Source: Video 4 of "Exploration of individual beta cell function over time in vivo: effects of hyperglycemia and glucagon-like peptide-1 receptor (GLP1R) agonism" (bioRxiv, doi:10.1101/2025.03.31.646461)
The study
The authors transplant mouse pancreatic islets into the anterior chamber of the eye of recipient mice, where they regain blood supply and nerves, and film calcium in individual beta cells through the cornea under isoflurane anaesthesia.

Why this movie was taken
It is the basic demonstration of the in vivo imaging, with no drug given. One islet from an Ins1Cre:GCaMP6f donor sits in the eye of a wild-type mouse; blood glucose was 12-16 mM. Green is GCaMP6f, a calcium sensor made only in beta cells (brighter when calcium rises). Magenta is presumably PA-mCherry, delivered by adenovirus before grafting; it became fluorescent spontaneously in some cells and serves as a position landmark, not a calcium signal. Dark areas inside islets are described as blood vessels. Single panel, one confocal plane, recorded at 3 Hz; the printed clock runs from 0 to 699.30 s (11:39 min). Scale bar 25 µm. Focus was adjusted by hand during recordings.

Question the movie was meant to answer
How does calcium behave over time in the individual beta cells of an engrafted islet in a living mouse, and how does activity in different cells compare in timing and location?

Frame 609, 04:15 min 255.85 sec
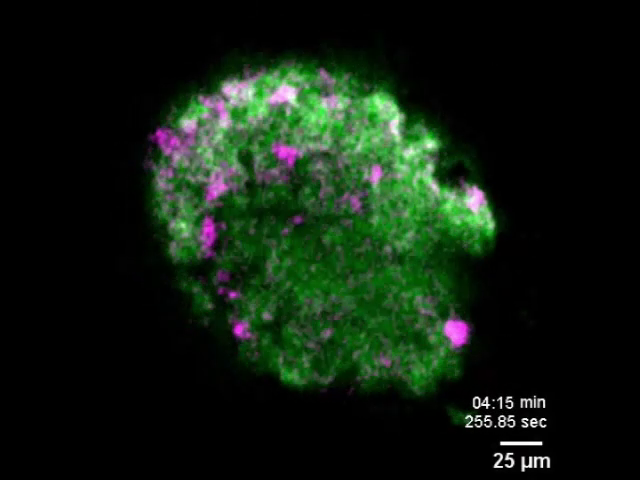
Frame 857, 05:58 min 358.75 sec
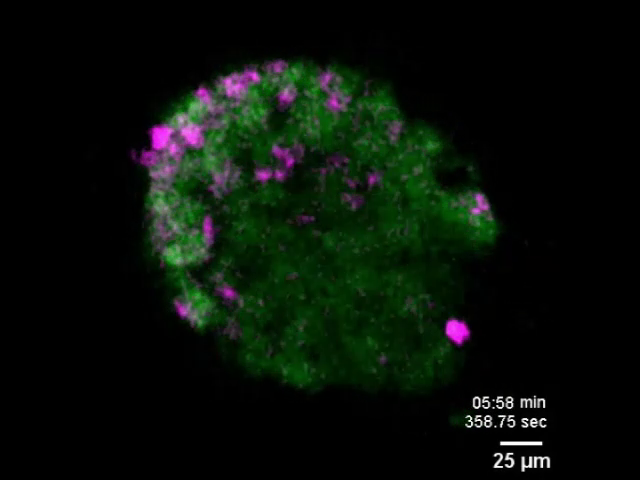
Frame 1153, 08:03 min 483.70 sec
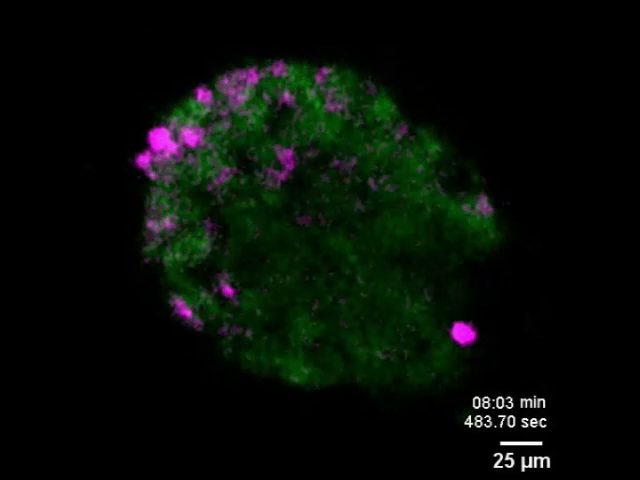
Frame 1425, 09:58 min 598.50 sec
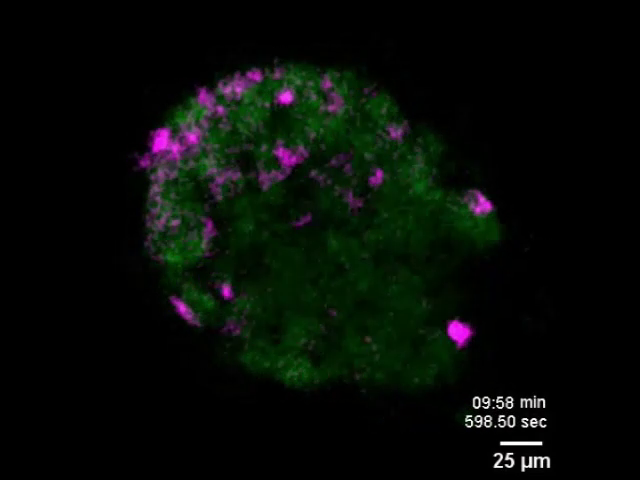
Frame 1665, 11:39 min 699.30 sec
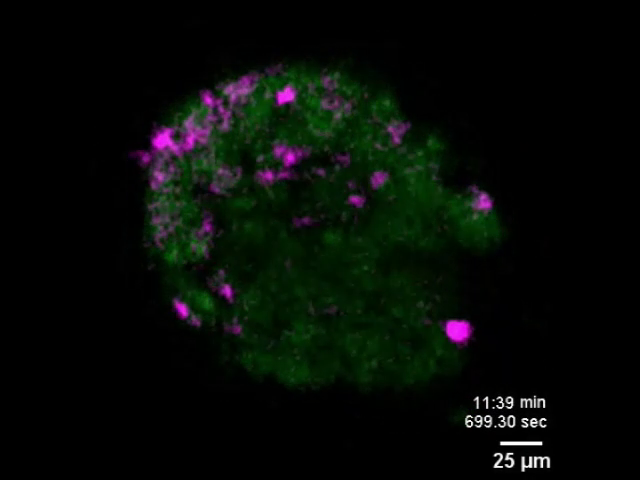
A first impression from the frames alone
The islet behaves like a horseshoe of two conducting arms joined at the lobe side and poorly joined at the flank tip. Seen in frames: at 379.40 s the lobe and upper arc are active while the lower islet and flank are mostly dim. At 419.30 s the lobe and the lower islet are active while the top is dim. The active areas are nearly complementary and meet at the lobe side, separated by a centre that stays comparatively dim even at wave peaks (299.95, 478.45 s). The flank tip lights late. Inference: a dim core, possibly vascular, poorly coupled or only optically attenuated, may force depolarisation around the periphery by either arm, so the flank's timing depends on which arm carries the wave. Such a geometry could in principle allow collisions or re-entry at the flank tip. Neither was seen.

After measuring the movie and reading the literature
Islet waves change starting side; no delayed core
In one grafted mouse islet, calcium waves start at varying places along the right-hand edge and the dim centre lights up on schedule with its surroundings, so the two opposite-looking snapshots are better explained by a changing starting place than by a horseshoe with a blocked middle.

A grafted islet filmed through the cornea gives a calcium wave about every 14 s. The first reader saw two nearly complementary snapshots and proposed a horseshoe: two conducting arms around a poorly coupled core, badly joined at the left flank tip.

First, the limits. This is one islet in one plane, sampled at 1.05-1.75 s. There is no vessel label, depth profile or coupling block, so mechanism is untested.

The snapshots are real. At 379.40 s the lobe and upper arc lead; at 419.30 s the lower right, bottom and lobe lead. Over 45 waves, the delay between lower and upper right varies with SD 0.73 s, against measurement noise of about 0.08 s. Twelve waves are clearly upper-first, 15 lower-first and 18 undecided, a continuum that does not follow focus. The snapshots are therefore best read as waves with different starting places. The upper flank's timing does depend on the starting side, as the reader guessed, but a crossing wave predicts that too.

A late core is excluded to about 0.1 s: the delay from rim to core is 0 +/-0.10 s, and the same test detects an injected 0.3 s delay. The core's fractional amplitude is close to its neighbours'. A harder rival is a silent core that only glows with scattered rim light. Simulated scatter reproduces the core's right-to-left gradient, so that gradient proves nothing. Scatter rises more slowly than the real core in 33-37 of 45 waves, though only by 0.04-0.23 s, and the core keeps cell-scale texture. I leave this rival at 15%. The wave is not perfectly planar either.

One part of the claim survives. The flank tip is 0.47 s later than its immediate neighbours in 43 of 45 waves, while no other region exceeds 0.05 s. Its signal is weak, but tip pixels of normal amplitude are also late. The cause is untested.

The source paper marks leaders at both right-hand sites, and maps a weakly connected lower-left corner and a connected centre in Fig 1, averaging over waves. It does not report the changing origin or the tip delay. In the other movies, video 17 shows a crossing front by eye and videos 5-7 were too noisy.

Shifting peripheral origins are known ex vivo: PMC11820133 found axis rotation in 57% of 25 isolated islets, and PMC10027448 found unstable initiators in slices. What remains is one in vivo case. The horseshoe is not supported.

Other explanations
1. Silent or poorly coupled core whose apparent signal is light scattered from an active rim (the form of horseshoe still alive): about 15%. For: it reproduces the core gradient and would preserve dF/F; rim pixels cannot separate paths (rho 0.76 both ways). Against: rise times and texture, neither decisive.
2. Horseshoe with a core that fires late: about 3%. Against: 0 +/-0.10 s delay, with a working positive control.
3. Origin change is focus change: about 4%. Against: landmark rho -0.01. For: focus wanders, and the 16.1 s frame is a focus jump (landmark 19 against about 180).
4. Snapshots are phases of one fixed wave: under 2%. Against: order reverses; split-half noise 0.075 s.
5. Tip delay from weak signal: about 25% of that sub-claim. For: tip dF/F 1.49 is lowest, and residual falls with dF/F (rho -0.48). Against: other low-dF/F pixels are late by only 0.08 s; tip pixels with normal dF/F by 0.39 s.
6. Collision or re-entry: not established. One possible second lower-islet rise (656.2 s, landmark steady) among 45 waves; sampling would miss brief events.

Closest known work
Nearest, opened: PMC11820133, Jin et al., eLife 2025. 3D light-sheet of isolated mouse islets; peripheral leaders change between oscillations by rotation of the wave axis, substantial in 57% of 25 islets; most synchronised cells at the centre. Same: shifting peripheral origin. Differs: ex vivo, whole-islet 3D. Left as new: only one islet showing it in vivo, in a 12-minute recording whose authors averaged both sites into one leader set, plus one late corner.

Opened: PMC10027448, Sterk et al., 2023. Slices; wave initiators less stable than hubs; 30-100 um/s.

Opened: PMC3554663, Stozer et al., 2013. Slices; delay linear with straight-line distance, 80-92 um/s, roughly constant direction (differs from here).

PMC11996457 is the source preprint. PMC11820101 and PMC13124488 seen in search only. One search for spiral or re-entrant islet waves gave no horseshoe islet.

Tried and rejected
Rim geodesics, straight versus around: equal. Centre-between-neighbours, centre-last and core-gradient tests: dropped as evidence after the injected-delay and scatter controls showed they cannot discriminate. Whole-rim light mixture (1.84 s rise): too crude, replaced by local kernels that differ much less. Clean two-class split: a continuum. Focus as the cause of origin change: no correlation. Re-entry: not established. Skipped frames: unavailable. Videos 5-7 maps: too noisy.

